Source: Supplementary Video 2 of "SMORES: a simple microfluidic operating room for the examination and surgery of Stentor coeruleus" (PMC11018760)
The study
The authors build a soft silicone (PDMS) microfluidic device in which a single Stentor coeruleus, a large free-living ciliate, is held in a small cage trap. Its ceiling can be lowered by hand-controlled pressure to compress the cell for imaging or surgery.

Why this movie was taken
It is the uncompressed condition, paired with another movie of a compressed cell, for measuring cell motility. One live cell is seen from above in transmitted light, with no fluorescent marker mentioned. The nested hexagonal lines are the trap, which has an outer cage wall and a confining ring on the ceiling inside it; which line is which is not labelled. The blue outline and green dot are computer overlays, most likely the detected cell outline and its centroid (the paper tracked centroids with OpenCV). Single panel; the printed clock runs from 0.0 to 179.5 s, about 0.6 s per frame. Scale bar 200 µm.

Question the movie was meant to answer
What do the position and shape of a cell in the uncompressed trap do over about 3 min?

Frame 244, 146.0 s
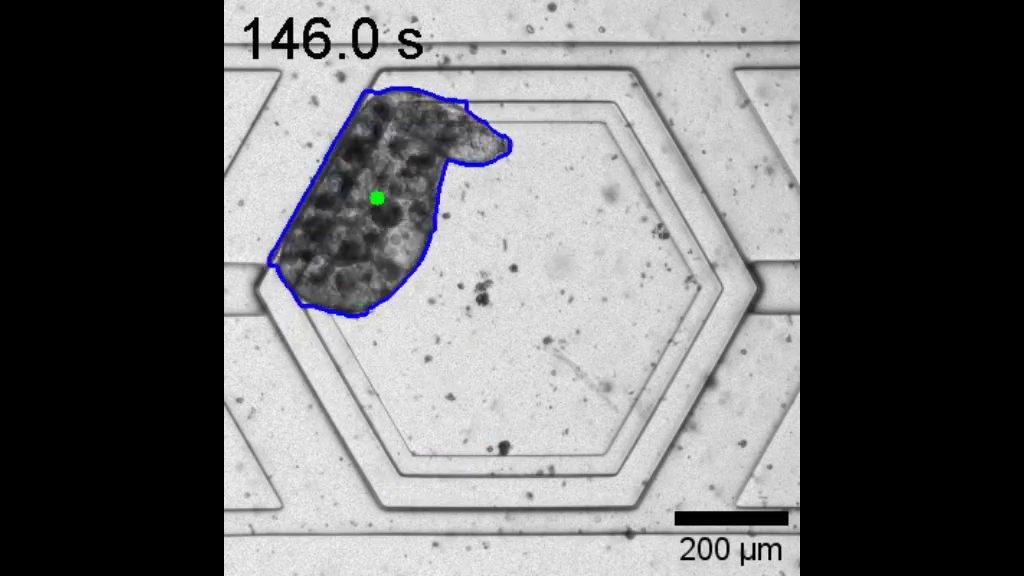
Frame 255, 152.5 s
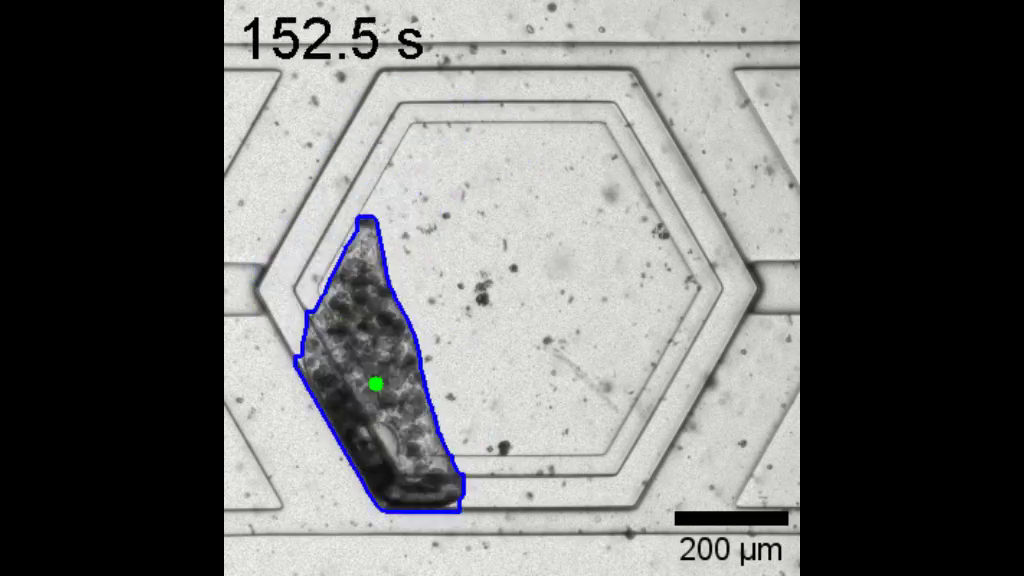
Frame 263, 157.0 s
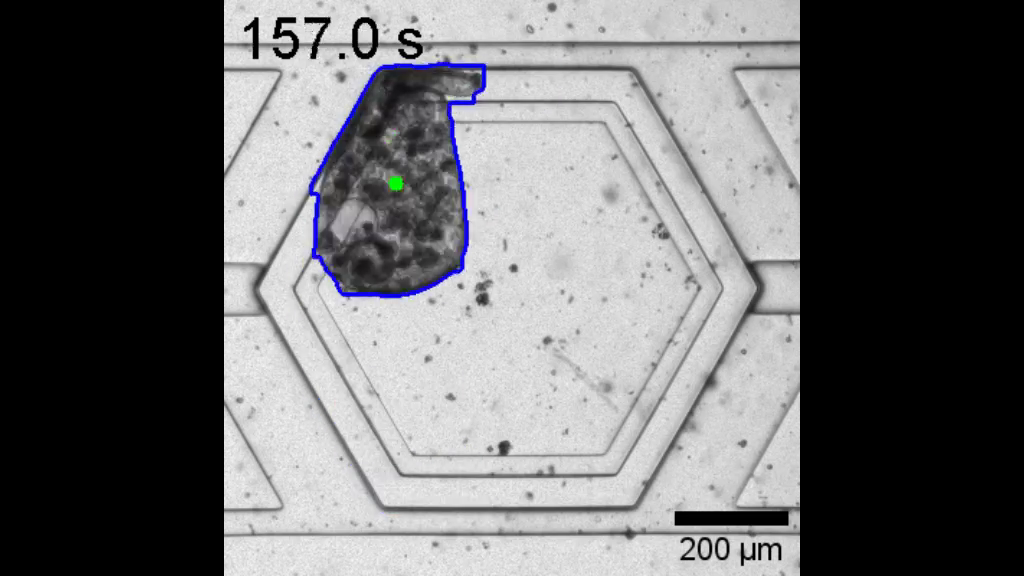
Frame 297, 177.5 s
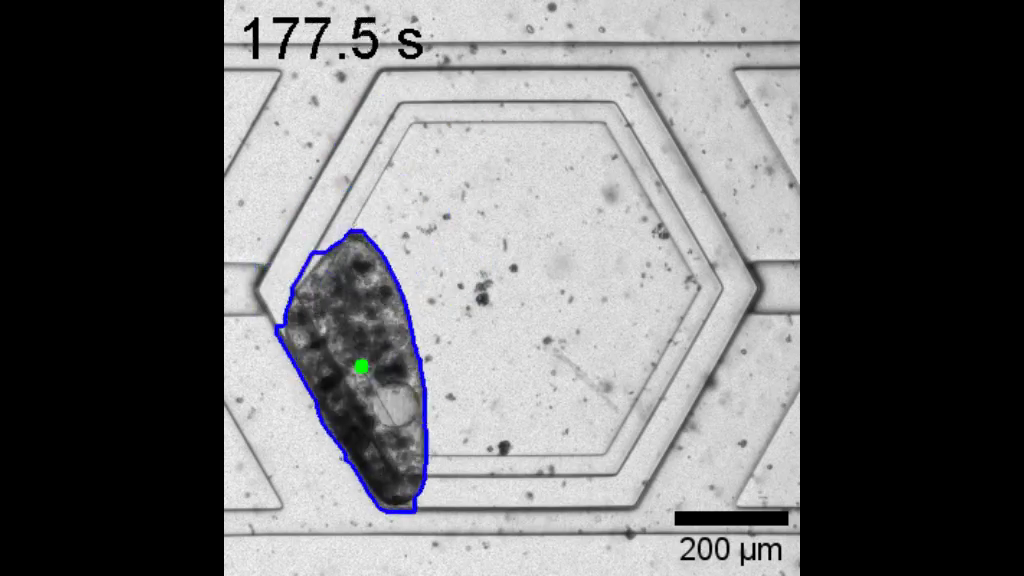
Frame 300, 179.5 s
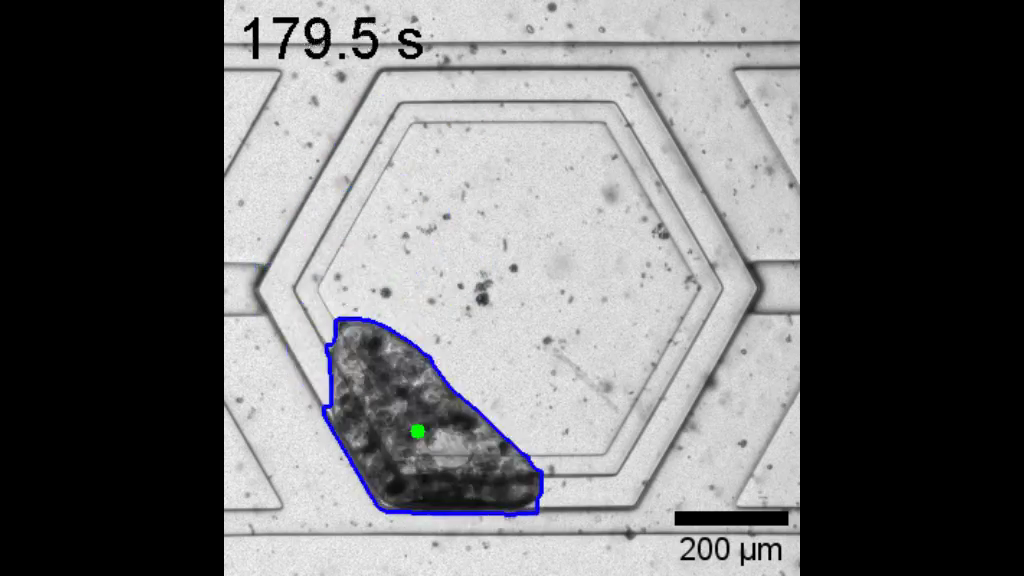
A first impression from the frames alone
The tail stays blunt for several seconds after the final retreat, a possible local posterior contraction. Seen: at 168.5 s the posterior ends in a narrow point. After the tail-first crossing into the upper corner it looks blunt at 174, 177.5 and 179.5 s, although the cell is again moving forward and lengthens from about 410 to 510 µm. In nearly the same corner and heading at 137 and 152.5 s the tail was sharply pointed. A similarly blunt tail follows the retreat before 20.5-21 s. Wall folding should relax once the tail is free, so several seconds of bluntness is harder to explain by jamming. Established: myonemes can shorten the posterior and re-extension is slow. Inference: contraction may have been graded and confined to the posterior. A tail tucked under or above the body would look the same.

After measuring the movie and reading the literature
Stentor tail stays stubby after last retreat
After the last of 18 backward swims, this trapped giant cell kept a short, wide tail for at least 6.6 s, but the tail had first been visibly folded and was also broad for long spells early in the movie and once without any retreat, so a local contraction is not shown.

What cannot be tested comes first: this is one cell, one focal plane and one frame per 0.6 s, without a cortical or calcium marker, so contraction, folding and squeezing cannot be separated decisively, and no other movie of the paper offers an uncompressed swimming cell.

Stentor swims as a cone, mouth end first and narrow holdfast end behind. In this trap it wedges its front into a corner, backs out tail-first and sets off again. The reader noticed that after the last retreat the tail did not regain its point. That is correct. The cell filled 0.270 of a 60 µm disc at the tail tip before, then 0.363 and 0.323 afterwards, for 12 of 12 frames until the movie ended, at least 6.6 s. The cell moved forward throughout and the tip was 99-190 µm from the outer wall, so it was not simply pinned.

The episode is not unique. Of 18 detected retreats, 12 ended with a pointed tail within 3.6 s, some never having blunted; three collapsed tails re-tapered in one frame. But all five retreats before 27 s were also slow, often with a tail already broad, and from 97 to 109 s the tail was broad with no retreat. In the same corner two passes were sharp and two blunt. Against frames of equal cell length the last seven are in the upper range, not outside it.

Folding is seen. In frames 284-288 the tip lies at the innermost ring line, and frames 285-288 show a lens-shaped overlap of tail and body. The ring hangs from the ceiling as a step. Fold lines are gone by 289 and a dark apex shows from 294. Slow redistribution of contents in a squeezed cell, front wedged, then accounts for the stubby cone; this mechanism is inferred.

For contraction, the tail is already broader at frame 283, 164 µm inside the ring. Against it, 2 of 6 retreats with a mid-trap tip show such a rise, and in the other the tail merely curled. The measure therefore does not single out contraction.

The passages and figures examined in the source paper report centroids only. The nearest paper opened, PMC9663998, reports 16.2 s for re-elongation to a cone and very rare contraction of swimming cones. What is left is a small tail-level example of slow shape recovery. A side view or focus stack through a retreat would decide it.

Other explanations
(1) Graded myoneme contraction of the posterior with slow re-extension: about 18%. FOR: at frame 283 the tip is 164 µm inside the ring line and f60 is up by 0.06 over the preceding frames, while the cell lengthens 460 to 539 µm; at 284 it is a thick nub. AGAINST: of 6 retreats with a measurable mid-trap tip, 2 showed a rise of 0.06 or more, and the other (frame 243, +0.08) was a visibly curled tail that became pointed at once, so the measure does not separate contraction from curling; broad tails without retreat; cone contraction is rare in published Stentor. A millisecond contraction cannot be resolved at 0.6 s.
(2) Tail tucked above or below the body to the end: about 15%. FOR: overlap seen at 285-288. AGAINST: no fold lines from 289, dark apex at the visible end at 294-298. One focal plane cannot exclude it.
(3) Rotation about the long axis, or spontaneous slow change in tail width unrelated to the retreat: about 7%. FOR: broad spells before 39 s and at 97-109 s. AGAINST: onset within the retreat. Measurement error is unlikely: visible by eye, no repeated frames, sharp tails detected in matched frames.

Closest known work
Nearest: PMC9663998 (opened). Stentor in 0.2 mm deep chambers: contraction 2.1 and 15.6 ms, droplet-to-cone re-elongation 16.2 s (n=13, 10 cells), contraction out of the swimming cone only three times in over 6 h. Same: return to a cone over many seconds. Differs: whole-cell length, no tail shape, no folding. Left as new: only a tail-level example after folding in a trap, one cell.
PMC4541324 (opened): Paramecium bends against channel walls and relaxes to its original shape. Same: passive bending by confinement. Differs: species, whole body, no lasting deformation reported in the passages read.
PMC8017755 (opened): rapid whole-cell contraction on poking, and slow wound contraction (100-250 s) with folding. Differs: wounded cells.
PMC11018760 (source, passages read): not reported.

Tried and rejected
Immediate spring-back from jamming: rejected for this episode (12 of 12 frames broad, tip off the wall). Corner geometry alone: rejected (two of four passes sharp). Retreat as necessary cause: rejected (97-109 s run). Final episode as unique: rejected (5 early retreats also slow). Length alone: insufficient. Overlay artefact: rejected by independent segmentation. My earlier wording of four one-frame recoveries is corrected to three in one frame and one in two. f60 at frames 128 (0.16) and 218 (0.50) are tip outliers; they affect two retreats in the count. The f100 dip at frame 288 (0.26) is a fold corner. Eight searches gave no posterior-only contraction; PubMed Central only, so older Stentor literature is not covered.

